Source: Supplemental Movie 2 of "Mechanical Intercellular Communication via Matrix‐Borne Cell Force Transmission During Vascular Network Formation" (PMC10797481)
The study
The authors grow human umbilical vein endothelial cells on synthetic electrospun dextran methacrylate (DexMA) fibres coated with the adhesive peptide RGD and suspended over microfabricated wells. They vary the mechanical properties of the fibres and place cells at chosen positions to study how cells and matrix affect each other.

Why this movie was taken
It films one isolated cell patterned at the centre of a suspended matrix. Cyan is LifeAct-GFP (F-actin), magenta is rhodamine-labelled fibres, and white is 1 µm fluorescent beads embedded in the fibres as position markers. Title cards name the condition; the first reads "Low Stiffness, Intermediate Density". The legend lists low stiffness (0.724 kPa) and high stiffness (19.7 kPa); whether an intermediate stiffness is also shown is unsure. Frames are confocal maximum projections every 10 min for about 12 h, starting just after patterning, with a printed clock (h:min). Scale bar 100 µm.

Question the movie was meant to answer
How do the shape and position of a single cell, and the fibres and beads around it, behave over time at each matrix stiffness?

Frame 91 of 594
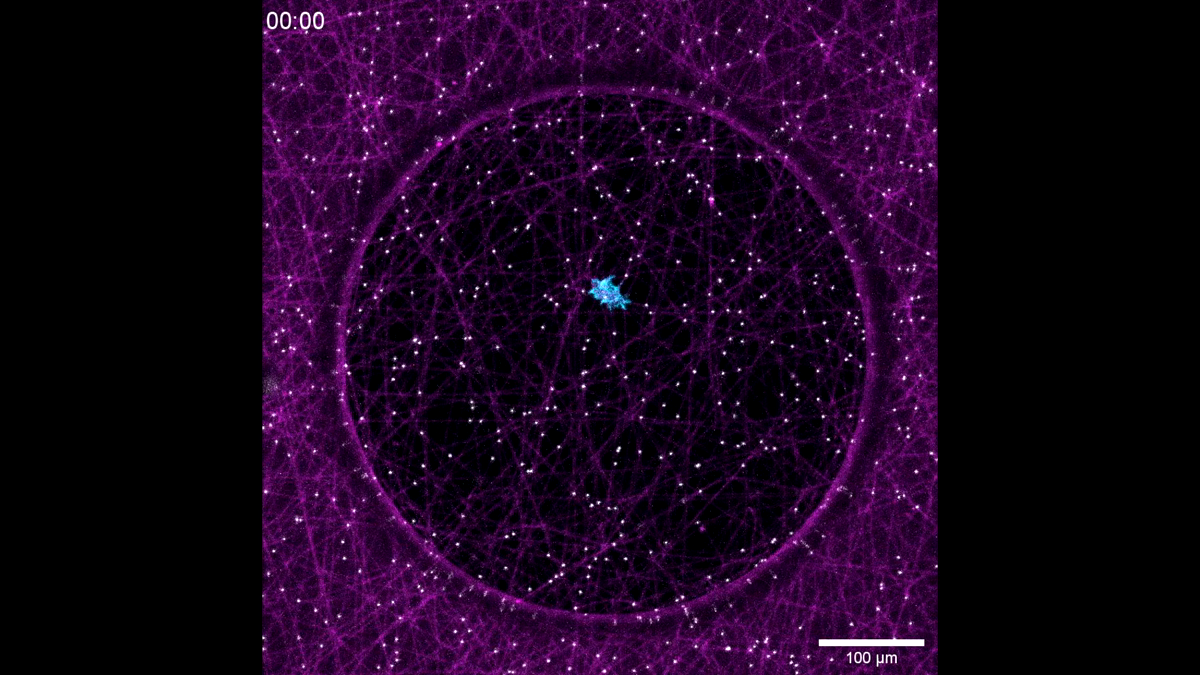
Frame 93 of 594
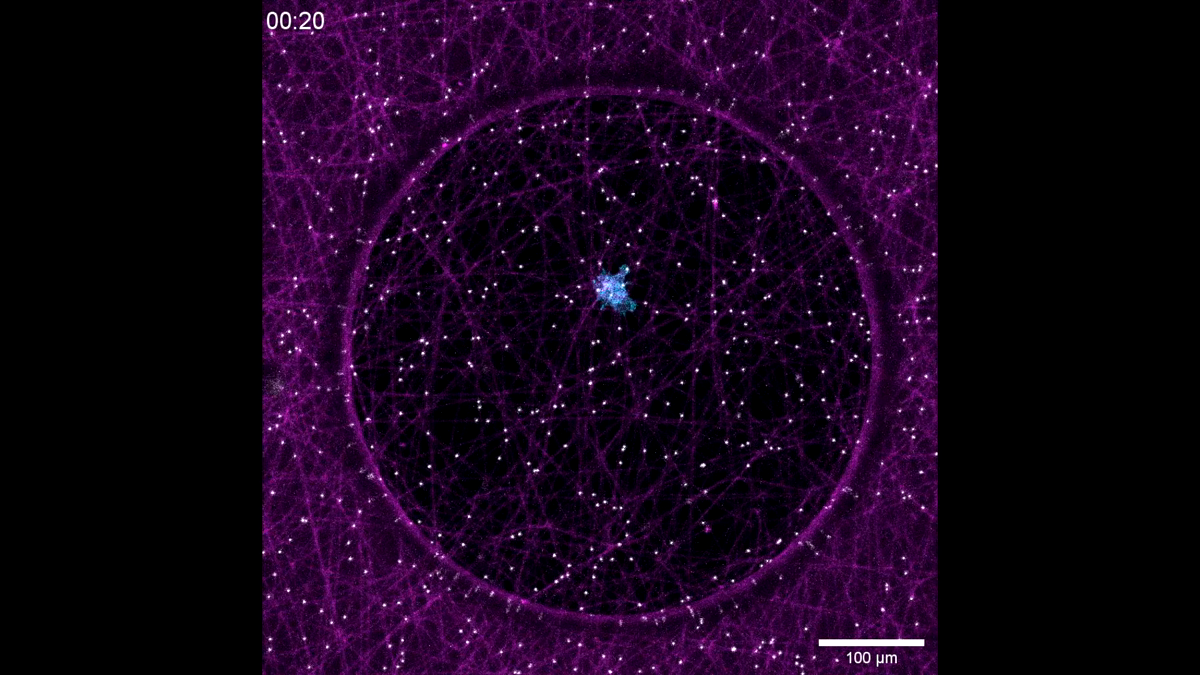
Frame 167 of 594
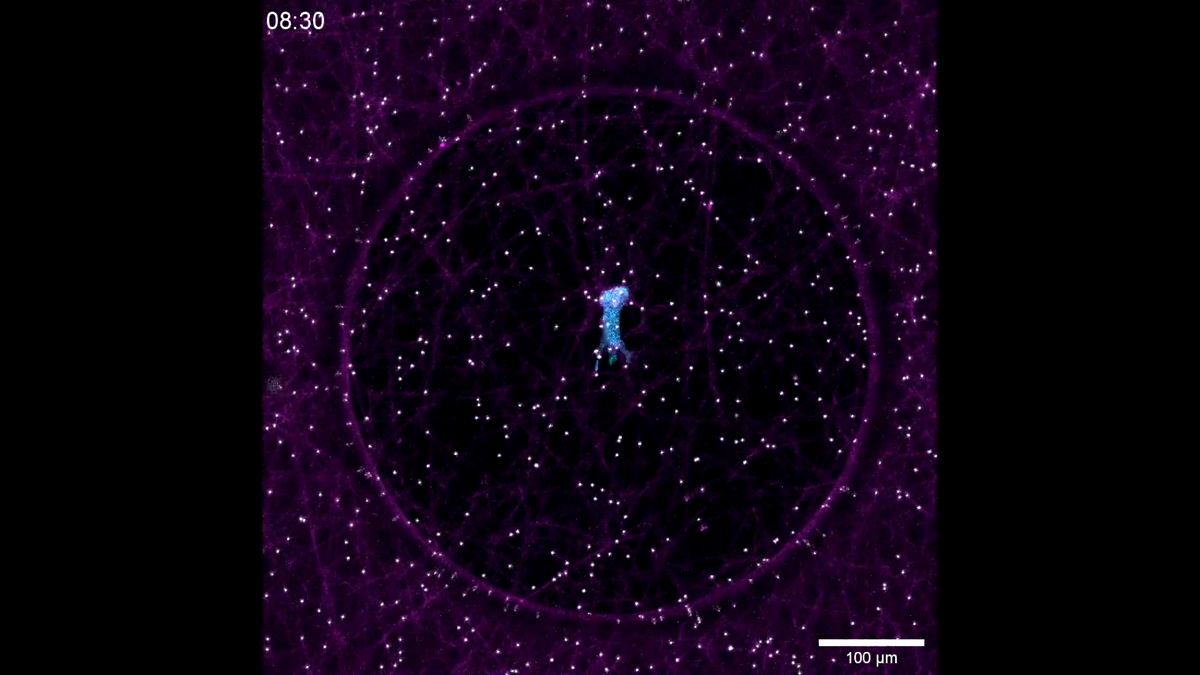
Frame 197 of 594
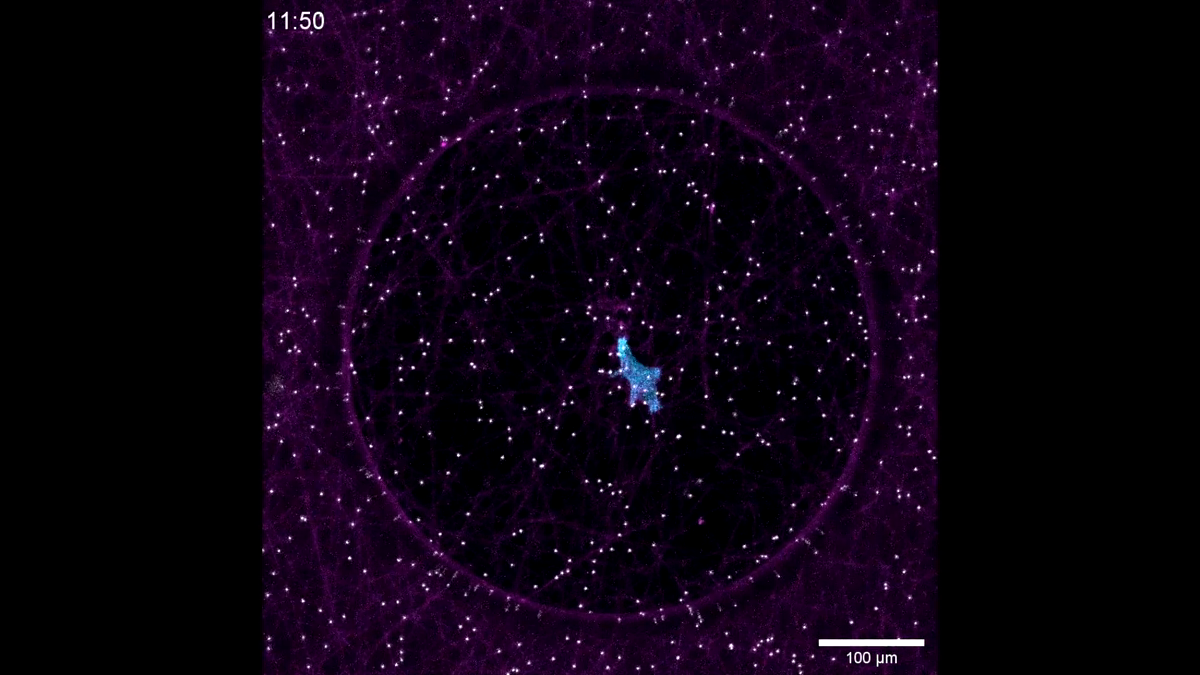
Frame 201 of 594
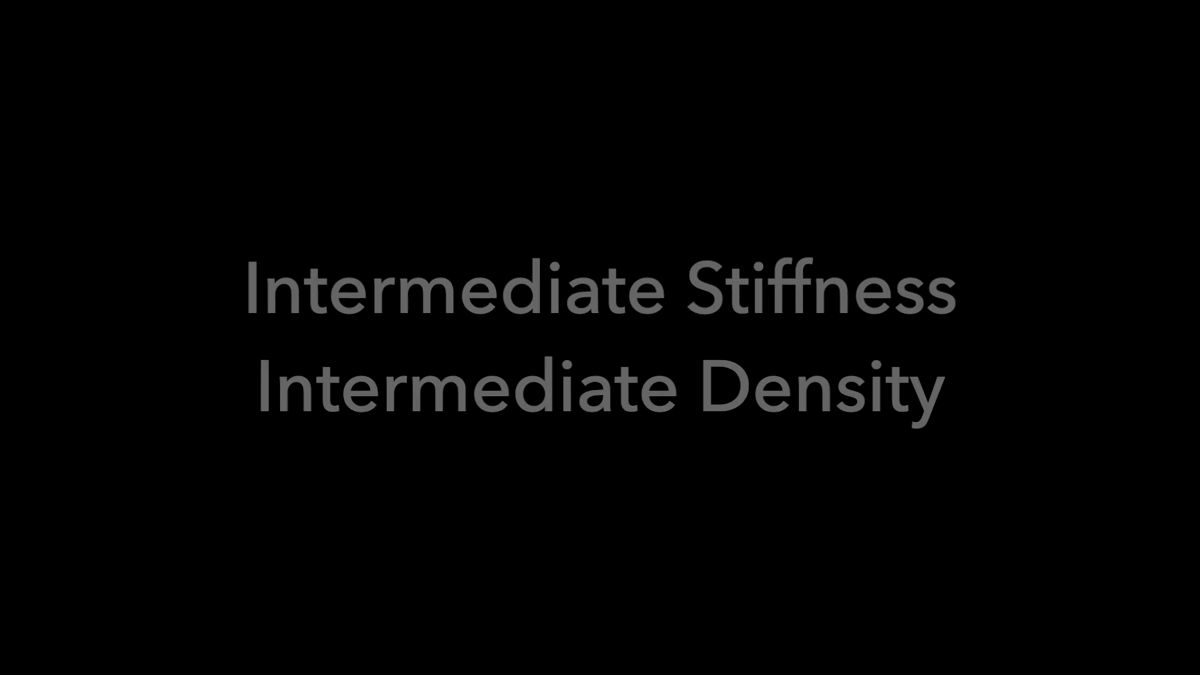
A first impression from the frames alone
The cell leaves the densest matrix it made and drags that knot behind it. Seen: after recruiting fibres around itself the cell extends away from the knot, frees its rear and travels about 60 µm, while knot beads follow by about 10–14 µm. A plain attraction to gathered RGD would favour staying. Inference: outward fibres tensioned by the cell may guide it better than the dense tangle, or the knot may act as a trailing anchor. The intermediate-stiffness cell also ends by moving away from a dense fibre tangle that its lower prong had reached, although that tangle existed at the start.

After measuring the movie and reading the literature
Cell crawls off its gathered fibres, pulling them
One of two isolated blood-vessel cells that gathered a clump of soft fibres later crawled off it, and the clump moved about 11-27 µm after the cell together with the surrounding mesh, which looks like ordinary pulling by a crawling cell.

First, what could not be tested: no tension, attachment or adhesion was measured, no link was cut, and only 1 of 2 isolated knot-making cells left its knot. Claims about guidance or anchoring therefore stay open.

What is seen is solid for one cell. On the softest fibres it spreads briefly, gathers fibres, and sits as a ball of 608-688 µm2 from 3:00 to 6:30. Near 7:20 it protrudes south, elongates, and its rear slides off the gathered knot. After drift correction the centroid moves about 89 µm and the rear about 61 µm.

The knot follows. Twelve beads in or near it move 11-27 µm south, more than the 10-14 µm first reported. The motion is not peculiar to the knot: north of the cell it falls from about 18 µm to 10 µm at 60-100 µm, 5 µm at 100-150 µm and 0.5 µm further out. That is strain of a compliant mesh. Beads ahead of the cell moving toward it appear in the arrow map, but southern ring medians are near zero and scattered. The vacated knot stays about three times brighter than the well mean and shows no rebound, though only 7 of 14 beads remain within 30 µm.

Does tension guide the cell better than density? The evidence is mixed. The southern sector became fibre-rich at 22-65 and 40-80 µm before exit, but not within 45 µm, where it ranked 7th-8th of 12 from about 3 h to 7 h. A northern fan was equally rich. While the cell was round, beads relaxed outward, most on the side it later took, which does not favour rising tension there. Exit was also roughly toward the well centre.

It does not repeat in the 4 movies opened. The low-density cell in Movie S3 stays on its knot; the high-density cell has none; in 2 soft pairs no cell is seen leaving a knot. The intermediate-stiffness tangle predates spreading.

The source paper already plots this cell's path and bead maxima (Figs 2D, 2E, S7), describes fibre recruitment under unspread cells and proposes extension along resisting fibres. I found no description of the departure itself in what I read. The nearest earlier work, by the same group, shows stationary fibre recruitment followed by rear failure and recoil in fibroblasts; permanent recruitment by endothelial cells is also known. What remains is one slow, recoil-free example of known behaviour.

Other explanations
(1) Knot as a special trailing anchor: rear and knot stay close and the knot moves 11-27 µm, but beads outside it move in a graded way. Untested without cutting. About 0.1.
(2) Avoidance of dense RGD: the S3 low-density cell stays on its knot and soft-pair cells stay on or join dense matrix. About 0.05.
(3) Direction random or toward the well centre: exit was broadly centreward (centre estimated by eye from a thumbnail); one cell cannot decide. Compatible with the crawling account; about 0.1 as a separate account.
(4) Drift, focus or bleaching: excluded for movement; fading and smear limit fibre brightness comparisons over time.
(5) Slingshot recoil (PMC6414652): similar stationary gathering, but exit takes hours with no rebound at 10-min sampling. Below 0.05.

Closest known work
Nearest: PMC6414652 (opened). Same group; fibroblasts on deformable DexMA fibres recruit fibres while stationary, then the rear fails and the cell translates; bead tracking. Differs: sudden recoil, mostly aligned fibres, other cell type. Left as new: only that 1 endothelial cell left slowly without visible recoil, its knot and mesh following.
PMC10797481 (source, opened): same cell's path and bead maxima plotted.
PMC6327038 (opened): endothelial cells on DexMA recruit fibres beneath them; deformation appears permanent after lysis. Differs: networks, cells removed.
PMC8956187 (opened): single cells in collagen align and condense fibres and keep migrating persistently. Differs: collagen, HT-1080, no knot exit.
PMC9395190 and PMC5635002: abstracts only.

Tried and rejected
Stage drift as cause (far beads ~1 µm). Knot sliding independently of the mesh (graded motion). Recoil at rear release (none at 10-min sampling). Exit simply toward most fibre (northern fan equal, near ring ranks south 7th-8th). Intermediate-stiffness cell as second case (tangle pre-existing). S3 low-density inner-ring bead statistics (n=1 per ring late) and S3 sub-5 µm bead motions (coarse drift correction) were not used.

